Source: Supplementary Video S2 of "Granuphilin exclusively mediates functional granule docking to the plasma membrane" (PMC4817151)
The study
The authors made pancreatic β-cell lines from granuphilin knockout mice carrying an SV40 large T antigen transgene, and use live total internal reflection fluorescence microscopy (TIRFM) to follow insulin granules close to the plasma membrane, with or without granuphilin put back as an orange fluorescent fusion (KuO-granuphilin).

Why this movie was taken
It is the granuphilin-null condition, without KuO-granuphilin, for comparison with cells that received it. Green is Insulin-Venus (preproinsulin fused to Venus, delivered by adenovirus), which labels insulin granules. Cells are unstimulated, in low-glucose (2.8 mM) Krebs Ringer buffer. TIRFM lights only a thin layer above the coverslip (calculated penetration depth 100 nm), so granules are seen only near the membrane facing the glass. Single panel, 100 frames, one about every 103 ms; the printed clock runs from 0 to 10.242 s. A white scale bar is shown; its length is not stated for the movie.

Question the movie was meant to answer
How do insulin granules near the plasma membrane behave over about 10 s at rest in cells lacking granuphilin, and how much does each one move?

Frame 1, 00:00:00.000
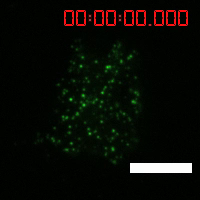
This β-cell holds a reserve of insulin granules just beneath the plasma membrane, and one frame shows well over a hundred Insulin-Venus puncta spread across its footprint, including a sparser, dimmer group in a thin extension at one edge. Each punctum is probably one granule, or a few too close to resolve. Venus travels as cargo with insulin, so it reports where granules are, not whether they are tethered.

In normal β-cells, granules arrive along the cytoskeleton, are held at the membrane, and fuse when glucose metabolism closes KATP channels, depolarises the cell and lets calcium in. Granuphilin links Rab27a on the granule to syntaxin-1a and Munc18-1 at the membrane, giving stable docking while also restraining fusion; in other work its loss removes docked granules yet raises secretion, at rest as well as after stimulation (PMC10511049).

This cell lacks granuphilin, but its granules still reach the thin illuminated layer, so granuphilin is not needed for that approach. Being within about 100 nm does not prove docking. Brightness varies among puncta, probably from differences in distance to the membrane and in Venus content. At low glucose fusion should be rare, though perhaps less rare than in a normal cell, and the test is whether these granules stay put or wander laterally and in depth, which a single frame cannot show.

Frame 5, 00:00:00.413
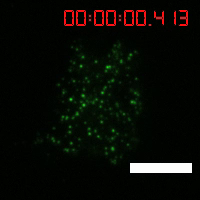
Most of this cell's granules stay where they were over 0.4 s, while a few shift independently, so granuphilin loss has not left the whole population moving freely. The clearest case is a touching pair near one corner of the cell: one granule creeps away over successive frames as its partner barely moves, until the two are resolved separately. Two other granules near the same edge move by less than about one punctum width. Since neighbours do not move together, cell or stage drift cannot explain this.

Short, local steps fit granules jostling within the actin-rich cortex or held on a loose tether, probably through other Rab27 effectors or the cytoskeleton. Motor-driven transport is possible for the separating granule, but the path is too short to tell. Equally, staying put for 0.4 s does not show docking. No punctum clearly flares and spreads as released Venus would, consistent with resting glucose.

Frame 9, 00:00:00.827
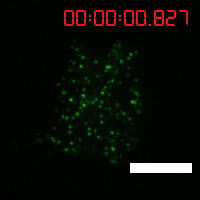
The cell still keeps most of its granules in place, but two of the movers step together. One granule midway between the cell centre and the edge nearest the scale bar stays put at first, then creeps about one punctum width toward that edge. Over the same 0.3 s a second granule, a few punctum widths nearer the edge, shifts by a similar amount in the same direction while losing about half its signal, although the other granules around the two hardly move. The parallel steps could mean a shared filament or one patch of yielding cortex, but because the second granule dims on the way, one granule sinking as another rises is also possible. A granule near the opposite corner's flank makes a smaller shift, mostly within the first 0.2 s, and then rests. The pair that had been separating now widens only slightly, so the earlier step has not become a long run, which weakens the case for sustained motor transport there.

Move-then-pause behaviour is probably granules shifting within the actin mesh or on flexible tethers; brief motor pulls could look the same. In other work granuphilin-mediated docking restricts granule motion, but so much stillness here suggests other restraints can hold granules near the membrane, at least for a second. There is no convincing fusion flash.

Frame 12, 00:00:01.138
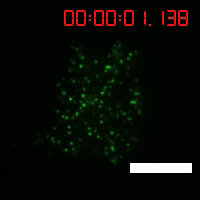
The cell shows one more granule close to its membrane, so the population is exchanging in depth as well as shifting sideways. At the margin on the flank above the thin extension, only a faint haze is visible at 0.827 and 0.931 s. By 1.034 s a compact punctum is there, and it is still present at 1.138 s. A dim punctum lay at the same place for the first 0.2 s of the record before fading, so this is probably that granule coming back up from slightly deeper rather than a first arrival, although a second granule cannot be excluded. The rise took about 0.1 s; because illumination falls about e-fold per 100 nm, a short approach is enough. Venus brightening as a fusion pore neutralises the acidic granule lumen is an alternative, but the signal does not spread or fade over these two frames. Whether the granule has docked is unknown.

Most other granules hold position. In a touching pair on the opposite flank, one granule shifts by less than a punctum width, turning the pair's axis, and the two stay together, consistent with local confinement. Without granuphilin a granule can evidently leave and regain the membrane-proximal layer within a second, though how long this one stays remains to be seen.

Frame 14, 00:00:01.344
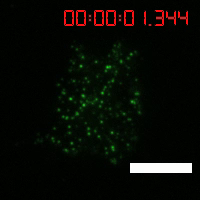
The cell's granules stay near the membrane, but several make small, independent sideways adjustments. A compact granule at the margin above the thin extension, probably the recent arrival, is still there, holding position until 1.241 s and then stepping slightly inward by 1.344 s. If it is the newcomer, approach has been followed by at least brief retention without full immobilisation, and the lack of spreading or fading further weakens a fusion explanation.

Near the far corner, the middle granule of a row of three moves toward its outer neighbour, also mostly in the last 0.1 s, while the other two barely shift. On the flank above the scale bar, the touching pair turns a little more without separating. Such small steps of differing direction fit local confinement, probably by cortical actin or flexible tethers, better than shared flow or drift.

Higher on that flank, a faint punctum beside a brighter pair blurs into haze by 1.241 s. That granule probably moved deeper or sideways, but it is too dim to call a departure or fusion.

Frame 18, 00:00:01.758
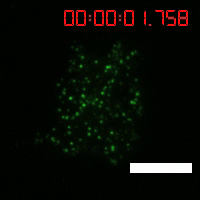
The cell keeps nearly all its granules in place for another 0.4 s, and the row of three near the far corner shows what the exceptions do. The middle granule continues toward its outer neighbour, shifting soonest at 1.448 s and then only creeping, so the gap on that side narrows while the inner granule lags behind. The two steps now share a direction, which makes a brief motor pull somewhat more plausible. The total is still only about a punctum width, so a slack tether or gap in cortical actin explains it as well.

On the flank below that row, an elongated punctum becomes compact by 1.655 s, while a faint punctum emerges from haze on its inner side. The elongated signal was probably two overlapping granules, one of which moved over the other or sank; the faint one may be a granule approaching from deeper cytoplasm. Farther down the same flank, a marginal granule loses its sharp outline, probably by moving deeper. Without a flash or spreading cloud, fusion is not supported.

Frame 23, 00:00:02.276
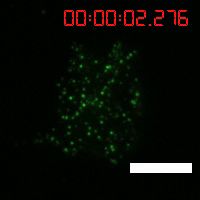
The cell's confinement of its granules shows most clearly in the row of three near the far corner, where the middle granule reverses. It still touches its outer neighbour at 1.862 s, then moves back along the row to lie beside the inner granule by 2.172 s, and rests. Its neighbours barely move. This out-and-back path weakens the earlier suggestion of a one-way motor pull. It fits a granule wandering within a slack tether or a gap in cortical actin, though opposing motors along one track could also produce it.

Elsewhere, the touching pair near the edge beside the scale bar tilts without separating. At the margin above the thin extension, a granule, possibly the recent arrival, fades into haze by 2.276 s, probably by moving deeper. If it is the same one, its stay was only about a second, too brief to suggest stable docking. No flare or spreading Venus cloud accompanies the fading, so fusion is not supported. Most of the population remains in place.

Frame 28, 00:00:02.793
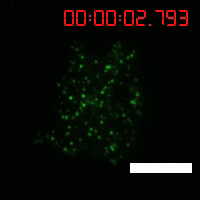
The cell's granules keep to their small territories, and the middle granule of the row near the far corner leaves its resting place again, this time by less and in a new direction. It rests beside its inner neighbour until 2.586 s, edges outward by 2.689 s, then slides mainly sideways by 2.793 s, about half a punctum width in all. The dimmer outer granule shifts inward at about 2.586 s, so the two lie closer while the inner one stays put. The first excursion ran out and back along the row for about one punctum width, and this one does not retrace it, which fits wandering within a slack tether or actin gap better than two motors pulling along one track. The opposing steps of the neighbours argue against shared flow.

Between the cell centre and the edge nearest the scale bar, the upper granule of a close pair instead creeps gradually by less than a punctum width, with its partner nearly still. Near the adjacent flank, a compact granule dims and blurs by the end, probably sinking slightly deeper. No spreading Venus cloud appears, so nothing here supports fusion, and most granules remain in place without granuphilin.

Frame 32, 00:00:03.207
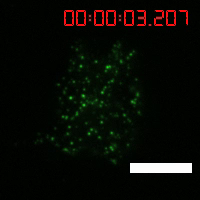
The cell continues to hold most of its granules in small territories, now for more than 3 s, though their freedom differs. In the row near the far corner, the middle granule jitters and shifts sideways by less than half a punctum width, with almost no movement along the row, leaving three separate granules in a nearly straight line. Sideways movement argues against a single track and fits better with wandering in a slack tether or actin gap. The inner granule dims a little almost in place, perhaps by moving slightly deeper.

At the margin just above the thin extension, a faint granule travels farther, moving about one and a half punctum widths along the edge away from the extension, mostly before 3.103 s. A short motor pull or passage through loose cortex could explain it. On the opposite flank, a blurred punctum looks compact again by 3.207 s. If it is the granule that dimmed earlier, it returned toward the membrane, so that dimming was not a departure. No Venus signal spreads as release would.

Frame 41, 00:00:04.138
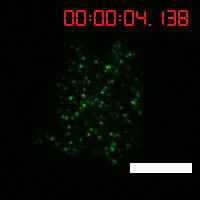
The cell still confines most of its granules after 4 s, but the row near the far corner shows that neighbours can rearrange within that limit. The outer two granules close up until they are unresolved by 3.517 s and stay together, briefly elongated, through about 3.9 s. By 4.138 s a dim granule lies separate again on the outer side, displaced toward the adjacent flank, while the brighter one has drifted back inward, so the row is now bent. If the dim granule is the original outer one, it too wanders. This bending weakens the single-track idea further and fits slack tethers or a shared gap in cortical actin. The brighter spot at 3.517 s was probably overlap rather than fusion, since two granules reappear.

In the cluster beside the scale bar, a hazy granule becomes compact by 3.724 s and stays separate from its neighbour, probably having moved closer to the membrane. At the margin above the thin extension, the recently moving granule is no longer distinct, having probably sunk deeper; no spreading Venus indicates release.

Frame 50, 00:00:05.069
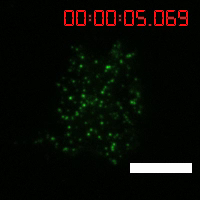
The cell keeps trading granules in depth while most hold their lateral positions, now for about 5 s. At the margin above the thin extension, a hazy granule is compact by 4.345 s and remains so through 5.069 s. It may be the granule that faded earlier, in which case it hovered near the membrane rather than leaving; a different granule from the reserve is equally possible.

In the row near the far corner, the brighter middle granule shifts sideways by 4.759 s to lie beside its inner neighbour, and the dim outer granule then moves inward, so the bent row becomes a tight, straighter group. Another change of direction again fits wandering in a slack tether or actin gap.

On the flank nearer the scale bar, a compact granule gives way to several dimmer puncta forming a short, slanting line by about 5 s. It probably moved deeper as others approached, perhaps along a shared filament, though no filament is labelled. Without a flash or a diffusing Venus cloud, fusion is not supported.

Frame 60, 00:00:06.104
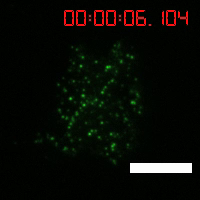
The cell's granules keep moving within small neighbourhoods while also exchanging in depth, after 6 s without granuphilin. In the row near the far corner, the three granules separate briefly at 5.276 s, but only two are distinct by 5.379 s. The dim outer one probably sank out of the illuminated layer, although overlap with the brighter middle granule is possible. That middle granule then shifts slightly outward, and by 6.104 s sideways toward the adjacent flank, again fitting a slack tether or actin gap.

Above the thin extension, signal strengthens beside a stable marginal granule, and by 5.586 s a compact punctum lies next to it. By 6.104 s the puncta form a curved chain leading toward the cell centre. Granules probably approached from deeper cytoplasm, perhaps along a microtubule, but alignment alone cannot show this. On the opposite flank, the slanting line has given way to a more compact punctum and a dimmer neighbour, weakening the earlier filament suggestion there. No spreading Venus cloud supports fusion.

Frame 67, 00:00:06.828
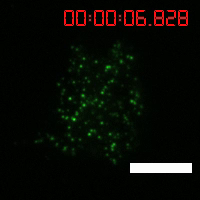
The cell brings a strongly labelled granule up to its membrane along the chain above the thin extension, making one punctum among the brightest in the cell. It appears on the inner side of the chain at about 6.2 s, is compact and nearly at full brightness by 6.311 s, and stays within roughly a tenth of that level to 6.828 s while shifting back toward the margin by just under a punctum width. The abrupt appearance probably means an approach from deeper cytoplasm within about 0.2 s. The dimmer granule next in line on the extension side is lost at about 6.7–6.8 s, but the bright one neither reaches its position nor jumps in signal then, so the dimmer one probably sank rather than merged. Movement along the chain makes a shared track slightly more plausible. Venus losing acid quench through a fusion pore could also brighten a granule, but the signal holds and there is no spreading cloud.

In the row near the far corner, the two remaining granules close up and become level by about 6.3 s, then tilt back, another reversal that fits slack tethering. On the flank nearer the scale bar, the compact punctum resolves into two by 6.828 s, so it was probably an overlapping pair. Most other granules stay in place without granuphilin.

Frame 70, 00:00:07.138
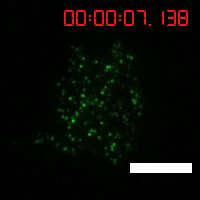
The cell moves the bright granule above the thin extension without releasing its cargo. The punctum stays compact while creeping back along the chain toward the extension, by less than its own width and mostly after 6.931 s. It has kept its brightness since about 6.3 s with no surrounding Venus cloud, which favours a heavily labelled granule, or two travelling together, lying close to the membrane over full fusion. Reversal along roughly the same line could reflect a shared track, but slack tethering would also allow it.

On the flank nearer the scale bar, the inner granule of a close pair steps outward by 7.035 s and again by 7.138 s, while its partner barely moves, until the two nearly merge and their axis turns. Where the extension meets the cell body, another granule dips slightly in signal at 7.035 s as it shifts by about half a punctum width, and has begun to recover by 7.138 s, a flicker too small to read as a change in depth. In the row near the far corner, the two remaining granules hold still, so a granule that wandered for seconds can also pause without granuphilin.

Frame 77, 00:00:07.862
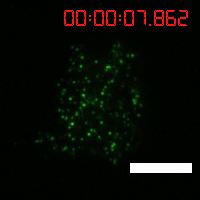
The cell carries the bright granule above the thin extension farther along its chain, now by about one punctum width. The granule barely moves until 7.449 s, then creeps toward the extension through 7.862 s and closes on the next granule in line, so that since 6.4 s it has covered rather more than two punctum widths. Continued movement in one direction makes a shared track and weak motor pull somewhat more plausible, though a drifting tether or yielding actin could do the same. It stays bright and compact, so its cargo appears retained.

In the row near the far corner, the pause ends. The outer granule moves sideways by about 7.345 s, slips slightly back by 7.656 s, then steps sideways and outward again, leaving the pair level and wider apart while the inner granule barely moves. This halting path again fits slack tethering. Where the extension meets the cell body, a dim granule shifts outward by about a punctum width, and by 7.862 s two dim granules are resolved there. The farther one may have been hidden beside the first or have risen from below, so a longer run by a single granule cannot be claimed.

Most of the population still holds position without granuphilin, and no Venus cloud suggests fusion.

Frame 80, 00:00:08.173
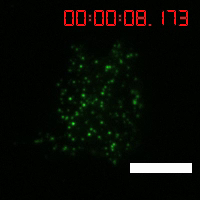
The cell again shows a third granule in the row near the far corner, where only two had been distinct since about 5.4 s. The brighter outer member of the pair shifts inward by 7.966 s as faint signal appears beyond it. By 8.069 s that signal is a dim granule, and by 8.173 s it is clearly separate, while the brighter one has dimmed. Two overlapping granules may have come apart, which would explain the dimming, or a granule may have risen from deeper cytoplasm as its neighbour sank. If it is the original outer granule, it lingered nearby rather than leaving. The compact outer punctum is not a spreading Venus cloud.

The bright granule above the thin extension now edges slightly inward, away from the next granule in line, which weakens the case for one-way motor transport. On the opposite flank, a marginal granule fades into haze, probably by sinking. Most others hold position without granuphilin.

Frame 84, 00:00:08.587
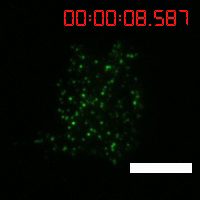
The cell keeps its granules close to their earlier positions while changing how near some lie to the membrane. In the row near the far corner, the middle granule shifts slightly sideways and brightens by 8.276 s, becoming level with its inner neighbour, which hardly moves. The outer granule dims almost in place, nearly vanishes at 8.483 s, and is faintly visible again at 8.587 s. It probably hovers near the limit of the illuminated layer, and its fading alone should not be read as departure. This again fits a slack tether or actin gap that allows movement in depth as well as sideways.

Farther down the adjacent flank, a hazy granule is compact by 8.276 s and remains so, probably having approached the membrane. If it is the one that had just faded, it sank only briefly. Between it and the row, another granule dims into a short smear, probably by sinking or from faint overlapping granules; without a preceding flash, fusion is not supported. The bright granule above the thin extension barely moves, further weakening the case for steady transport.

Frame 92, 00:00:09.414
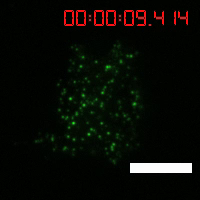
The cell's granules keep wandering within small limits, and the dim outer granule of the row near the far corner shows that sideways and depth movements can occur together. It creeps outward and toward the corner, is briefly sharper at about 9.0–9.1 s, then fades into haze by 9.414 s, probably sinking again. Its two neighbours stay close together and only jitter, so each granule appears separately restrained.

Below the row, the short smear becomes a compact punctum by 9.104 s and remains so. That granule probably came closer to the membrane, or one of two overlapping granules sank, so the earlier dimming was not a clear departure.

In the thin extension, a streak tilts by 9.0 s and resolves into separate puncta by 9.414 s, suggesting closely packed granules moving apart. The bright granule above the extension holds position, giving no support for continuing transport. Most granules remain in place without granuphilin, and no spreading Venus cloud indicates fusion.

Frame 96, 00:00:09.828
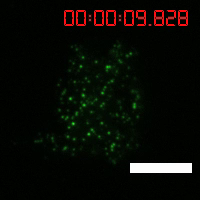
The cell lets several closely packed granules separate by less than a punctum width, showing again that neighbours are restrained individually. The bright punctum lying just inward of the row near the far corner, compact until about 9.5 s, lengthens by 9.621 s and is clearly two touching granules by 9.828 s, its peak dimming as the two part. It had looked like one steady granule, so some of the stillest puncta may be close pairs that move little. The fainter punctum farther down the adjacent flank only changes shape slightly. Near the cell centre, another elongated punctum resolves into two by about 9.7 s, and a bright punctum on the flank toward the scale bar stretches along the edge by 9.828 s, probably also an overlapping pair coming apart.

In the row, the brighter middle granule creeps sideways toward the corner, mostly after 9.621 s, while its inner neighbour barely moves, so the pair tilts again. The outer granule fades almost completely, probably by sinking, although it has reappeared before. These small movements fit slack tethers or actin gaps. The bright granule above the extension and most others hold position without granuphilin, and no spreading Venus cloud suggests fusion.

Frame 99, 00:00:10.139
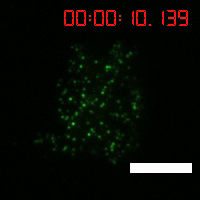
The cell keeps most of its granules in place to about 10 s, while the bright punctum on the flank toward the scale bar divides into two by 9.932 s. The granule nearer the scale bar stays distinct as its partner dims, confirming the suspected overlapping pair and suggesting that the partner then sank slightly. Farther up that flank, another granule blurs into haze by 10.035 s, while one lying inward of it sharpens from haze by 9.932 s and persists. Exchange in depth therefore continues in both directions at rest, with no spreading Venus cloud to suggest fusion.

In the row near the far corner, the middle granule edges toward the corner by 9.932 s, then back toward its inner neighbour, another short reversal that fits slack tethering. The bright granule above the extension hardly moves.

Over the whole record, granuphilin loss leaves most granules laterally confined while a minority wander or change depth. How far this differs from cells with granuphilin restored cannot be judged from this movie alone.

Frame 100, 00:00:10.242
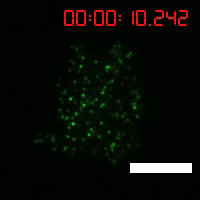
The cell makes no clear rearrangement in this last 0.1 s. In the row near the far corner, the two bright granules sit marginally closer together, a shift well under a punctum width that continues the earlier jitter. Farther down the adjacent flank, a small granule loses its sharp outline and another dims nearly in place. Both may have sunk slightly, but a single frame cannot separate that from signal noise, and similar fading has reversed before.

The record therefore ends with no spreading Venus cloud. Ten seconds is short for catching a rare event, so this does not contradict the raised resting secretion reported for cells without granuphilin (PMC10511049). Over the whole record, about 60% of the brighter granules that could be followed for at least 6 s end within half a punctum width of where they began, while about a fifth end a full width or more away. Something other than granuphilin can therefore restrain most of them, probably cortical actin or other tethers, but the restraint is loose for a sizeable minority. It does not show that they are docked, and granuphilin's own contribution needs the comparison with KuO-granuphilin cells.

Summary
This resting β-cell keeps well over a hundred Insulin-Venus puncta, mostly single granules or close pairs, within the thin layer beside its plasma membrane, although it lacks granuphilin. In other work, granuphilin docks granules through Rab27a, syntaxin-1a and Munc18-1 while restraining fusion, and its loss markedly lowers the number seen by TIRFM (PMC9988257). Most granules here keep nearly the same lateral position from 0 to 10.242 s, so other restraints, perhaps cortical actin or other tethers, must act. A sizeable minority wander independently. In the row near the far corner, the middle granule moves about one punctum width outward and back by 2.172 s, then shifts in other directions, and the row is rearranged until the end. Above the thin extension, a very bright granule appears at 6.2–6.3 s, moves rather more than two punctum widths toward the extension by 7.862 s, then nearly stops, staying compact. Other granules sharpen from haze or fade, probably by changing depth; the row's dim outer granule is lost at about 5.4 s, and one reappears there by 8.173 s. No spreading Venus cloud indicates fusion, but 10 s is short, and cells lacking granuphilin are reported to secrete more at rest (PMC10511049).

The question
Largely answered for this cell, in relative units. Of 76 brighter granules followed for at least 6 s, 63% ended within 0.4 punctum width of their start, and 18% ended at least one width away; about a quarter strayed that far at some time. For the typical granule, squared displacement flattens with time, as confinement would give, but the average keeps rising because of the mobile minority. About 40% of the brighter granules present at the start could not be followed to the end, through crossing, fading or sinking, so the most mobile are probably undercounted. Absolute distances are not settled, since the scale bar's length is unstated. Stillness does not prove docking. In the companion two-colour movie with KuO-granuphilin, the same tracking gave 87% within 0.4 width and about 1% beyond one width. This fits a restraining role for granuphilin, but it is one cell each, and that cell has far denser, brighter puncta.

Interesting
1. Loss of granuphilin may leave a mixture of restrained and roaming granules rather than loosening all equally: mean squared displacement at 4 s is about six times that in the KuO-granuphilin cell, but the median only about twice. Position does not explain it, as granules near the margin wandered no more than central ones. Moderately sure for these two cells. Test: track many matched cells, then add latrunculin. Exophilin-8 anchors granules in actin, yet losing it too did not lower the visible number further (PMC9988257), so the tether is open.

2. Some granules seem to hover at the edge of the illuminated layer. One marginal site above the extension holds a punctum at 0–0.2 s, 1.0–2.1 s and from 4.3 s, with haze between. A loosely held pool like this would be misread by simple arrival and departure counts. Moderately sure of the flicker, less of identity. Test: two-angle TIRFM for depth, with sparse photoactivatable labelling.

3. A roughly diagonal line of granules crosses the cell centre at 0, 5.069 and 10.242 s, and a shorter chain forms above the extension by 6.104 s, along which the bright granule later moves. Both could lie along microtubules or membrane folds. Low confidence, because dense puncta align by chance. Test: label microtubules and membrane, compare with randomised positions, and add nocodazole.

